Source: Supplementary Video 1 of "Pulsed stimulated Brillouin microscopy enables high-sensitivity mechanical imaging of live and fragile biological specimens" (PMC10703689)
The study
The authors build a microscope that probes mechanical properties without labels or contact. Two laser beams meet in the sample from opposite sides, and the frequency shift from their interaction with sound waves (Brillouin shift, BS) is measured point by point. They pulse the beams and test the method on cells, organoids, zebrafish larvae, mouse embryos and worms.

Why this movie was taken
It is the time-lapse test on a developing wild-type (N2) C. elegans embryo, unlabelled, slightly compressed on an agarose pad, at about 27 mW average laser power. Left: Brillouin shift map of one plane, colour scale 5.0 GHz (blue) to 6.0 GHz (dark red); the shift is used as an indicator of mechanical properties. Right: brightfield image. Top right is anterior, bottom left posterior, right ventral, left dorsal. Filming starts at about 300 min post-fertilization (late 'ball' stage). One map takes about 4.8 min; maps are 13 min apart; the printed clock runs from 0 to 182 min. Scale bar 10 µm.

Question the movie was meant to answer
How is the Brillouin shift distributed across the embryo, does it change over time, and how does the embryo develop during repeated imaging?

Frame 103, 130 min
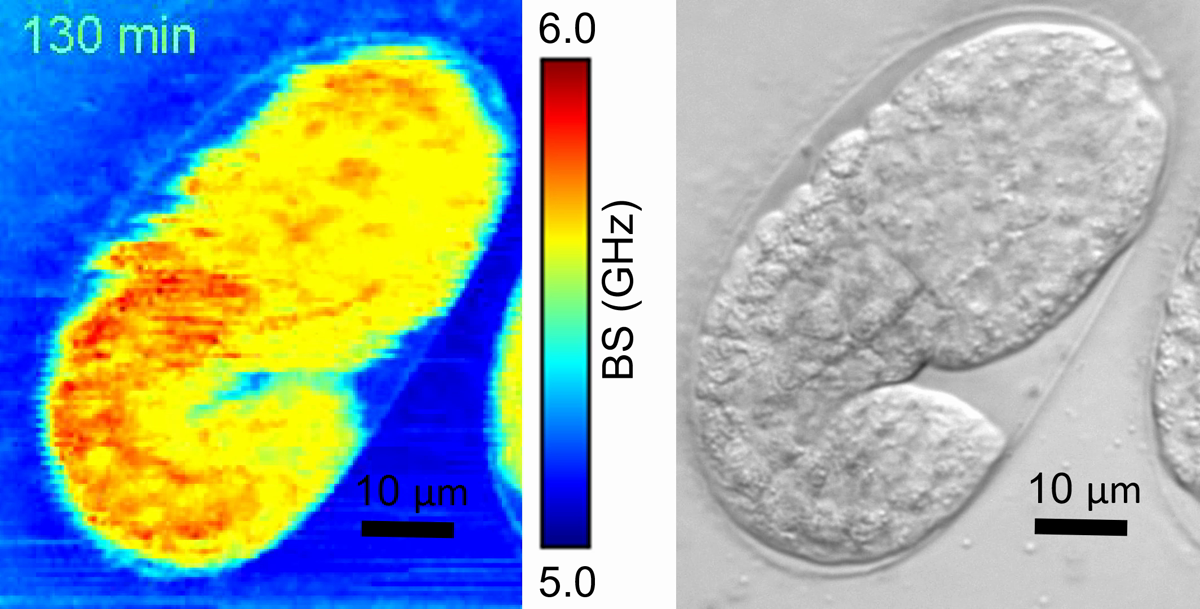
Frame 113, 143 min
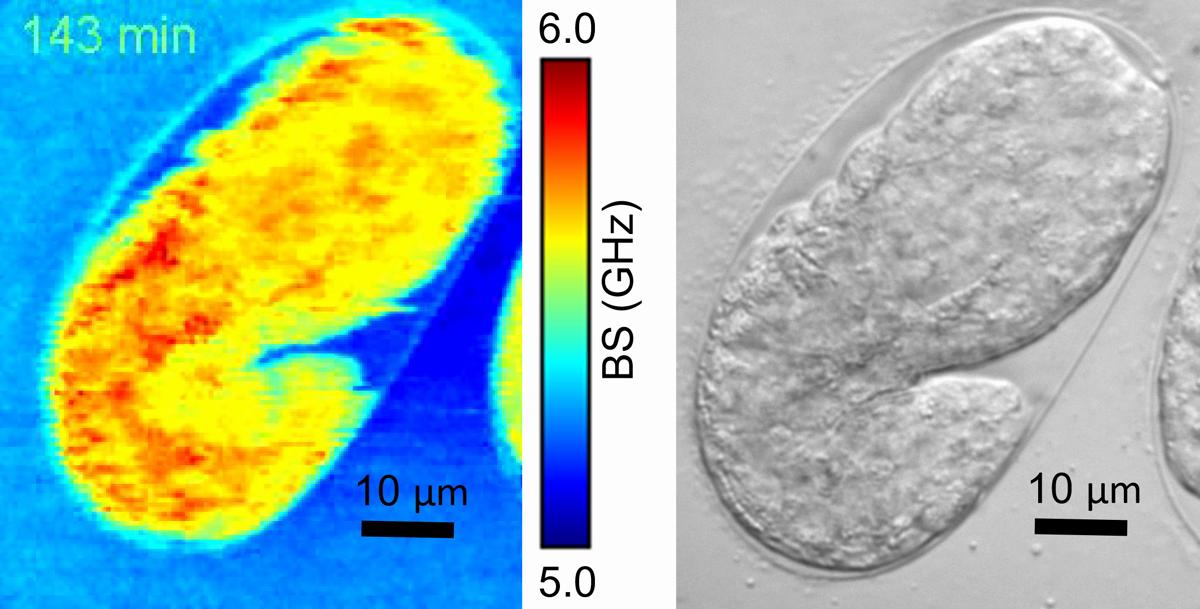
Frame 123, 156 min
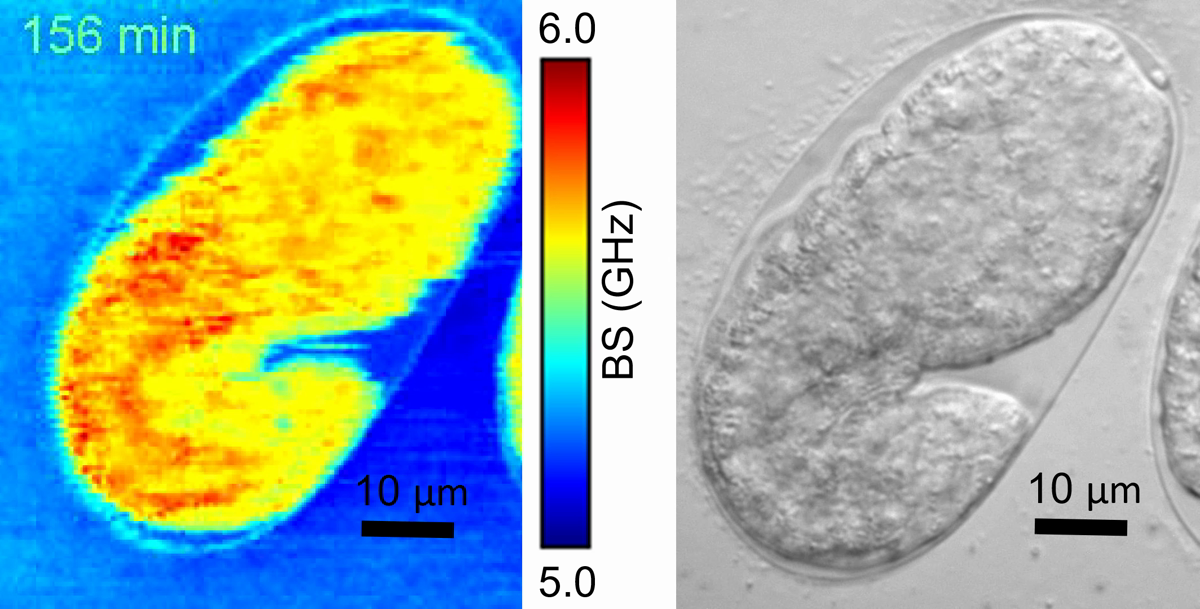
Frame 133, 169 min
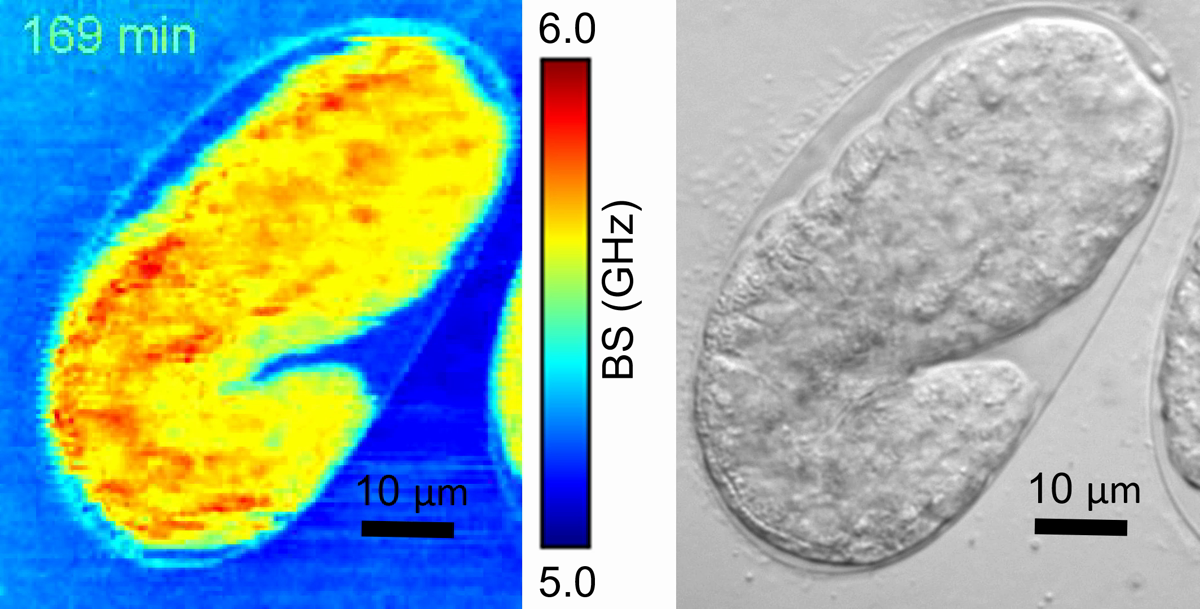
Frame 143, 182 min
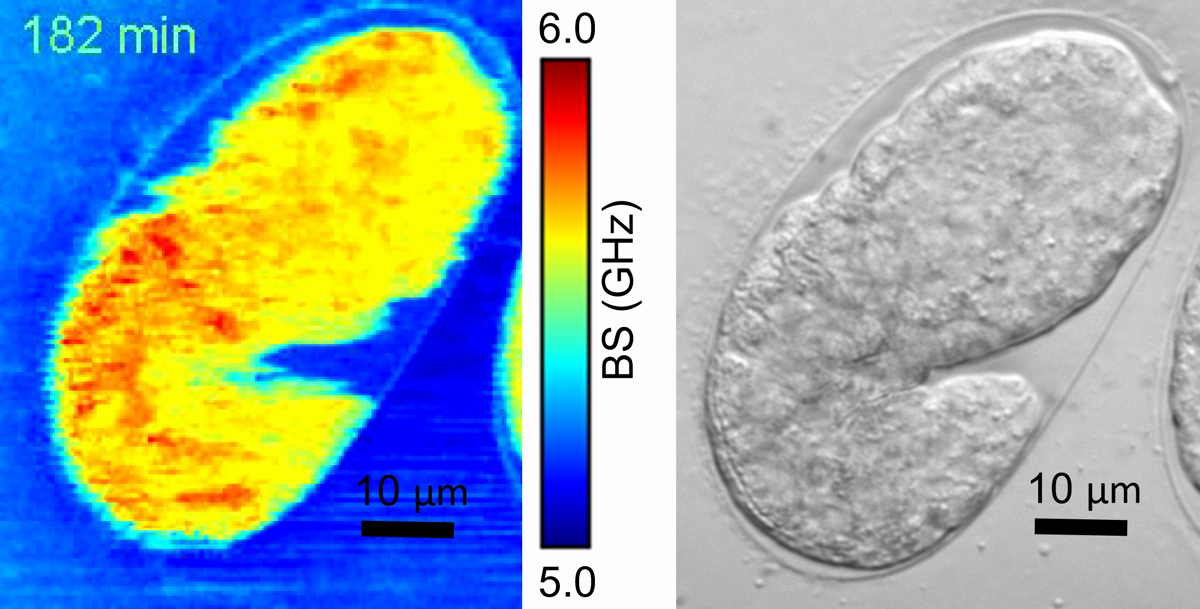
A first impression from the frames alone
Line-to-line jagged body edges beside a smoother eggshell, so the slow map may record muscle twitches. From 130 min the body edge is serrated between scan lines (strongest at 182 min) and the fold is doubled at 156 min, while brightfield shows smooth surfaces. At 182 min the shell and the neighbouring embryo's edge look comparatively smooth, which argues against whole-field scan jitter. The timing, about 430 min after fertilization, fits the known onset of body-wall muscle twitching. If so, muscle activity starts about on time although elongation has stalled, so the two programmes have come apart. The row-by-row edge offset could also serve as a movement record much finer than the 13 min interval.

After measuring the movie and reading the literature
Jagged outlines may record embryo motion during scanning
In one worm embryo scanned line by line over about five minutes, the body outline in several late maps jumps by 1-3 µm between lines about two seconds apart while the eggshell beside it stays steady, so the embryo probably moved during the scan, possibly by its ordinary first twitches, although muscle was never tested.

Three tests that this claim needs could not be done: there is no paralysed embryo, no fast brightfield during mapping, and no second movie. A fourth, a measured brightfield outline, was tried and failed. Everything below concerns one embryo.

A worm embryo begins to twitch partway through elongation, and a map built from lines about 2.2 s apart should show a twitch as a step in the outline. Every map, from the first, carries a small comb of 0.05-0.2 µm that also affects the neighbouring embryo. That is instrumental and accounts for the finest teeth.

Larger steps are also present. On the dorsal edge, backward steps seen at two separate thresholds occur in 4 of 7 maps from 104 to 182 min, most at 130 min (five starting lines, up to 1.65 µm). They also occur in 2 of 8 earlier maps, at 78 and 91 min, where edges are diffuse and spectra look noisy; dorsal roughness is in fact highest at 65-91 min. The ventral head shows none in 15. So the movie does not date an onset.

What holds best is the comparison with the shell. On the same scan lines and with the same tracker, the body is rougher than the shell in 7 of 7 maps from 104 min, and the shell has no step above 1 µm. The tracker can see such steps: jumps injected into the shell were recovered, well in five maps and less well at 104 and 130 min. Looser trackers gave a less clean result at 104 and 182. Whole-field scan jitter is therefore unlikely. Static dorsal lumps, which brightfield does show, remain a partial rival.

Motion within the shell is probable. That muscle causes it is inference from timing: first contraction at about 430 min, muscle function from 1.75-fold, and the authors' statement that twitching starts at about the end of the series. They print the serrated outlines in Figure 5 without remark. Epidermal movement, rolling or a laser effect cannot be excluded; the authors do report particle trapping at 27 mW in organoids.

The idea that muscle and elongation have come apart does not follow. The tail stops lengthening in this plane after 78 min, but contraction normally starts near this stage, ages are approximate, and a compressed tail can leave the plane.

Reading motion from scan lines is established in retinal imaging, and the twitch itself is well described. What is left as new is small: these particular maps probably contain it.

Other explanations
1) Scan comb. For: 0.05-0.2 µm alternation in 15 of 15 maps, at the neighbour too. Against: too small for 1-3 µm steps; shell has 0 steps >1 µm in 7 of 7. Explains the fine teeth; under 5% for large ones.

2) Noisy fits or an out-of-focus dorsal surface. For: worst at 65-91 min; backward steps at 78 and 91. Against: narrower, coherent edges at 130, 156, 182. Likely before 104 min; about 15% later.

3) Real surface lumps. For: visible in brightfield at 104-143 min; would also pass the shell test. Against: overlays show no overhanging one-line teeth, but this was judged by eye. About 10-15%, and part of the roughness in any case.

4) Line-wise frequency offset. For: left-right residuals negative in 6 of 7 late maps. Against: none significant (lowest p 0.06); line noise 4-11 MHz, not rising. Under 5%.

5) Optical trapping or other laser effect. For: authors report particle trapping at 27 mW in organoid lumen and a zygote trapped by 250 mW CW light. Against: no such report for embryos in a shell at 27 mW; should act from the start. About 5%.

6) Non-muscle motion (epidermal contraction, slip, rolling). Cannot be separated from muscle here; about 15%.

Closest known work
Nearest, opened: PMC9448323. Same: wild-type twitch onset, about 430 min, followed in brightfield at 1 Hz in 40 embryos. Differs: direct and far better measured; nothing about slow-scan maps.
PMC10703689 (source, opened): says twitching begins at the series end, does not link it to the edges.
PMC3986101 (opened): contraction from 1.75-fold, after epidermal elongation.
PMC4764590 (opened): motion blur once twitching begins, a known problem.
PMC6201912 (opened): raster images encode eye motion as warp and strip registration recovers a motion trace; the same principle in retina.
PMC5378343, PMC11189629, PMC6027879: not opened, abstracts only.
Left as new: only that serrated outlines in these Brillouin maps probably carry embryo motion; two searches found no such report.

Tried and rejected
- Second-difference roughness of the dorsal edge: no late rise, peak at 65-91 min.
- Left-right edge correlation: significant in 0 of 15 maps.
- Doubled-fold count: 156 min not exceptional; counts at 0 and 52 min may be background noise.
- Ventral head: backward steps in 0 of 15 maps.
- First shell tracker: poor at 0, 104, 130, 182 min; replaced by a constrained tracker with injected jumps, which still fails at 91 min and is weaker at 104 and 130.
- Ventral shell: tracker wandered into background and scale-bar noise; discarded.
- Brightfield outline: segmentation followed shell and debris, not the body; discarded, so the static-lump rival is judged by eye only.
- Interior anisotropy: confounded by comb and stripes.

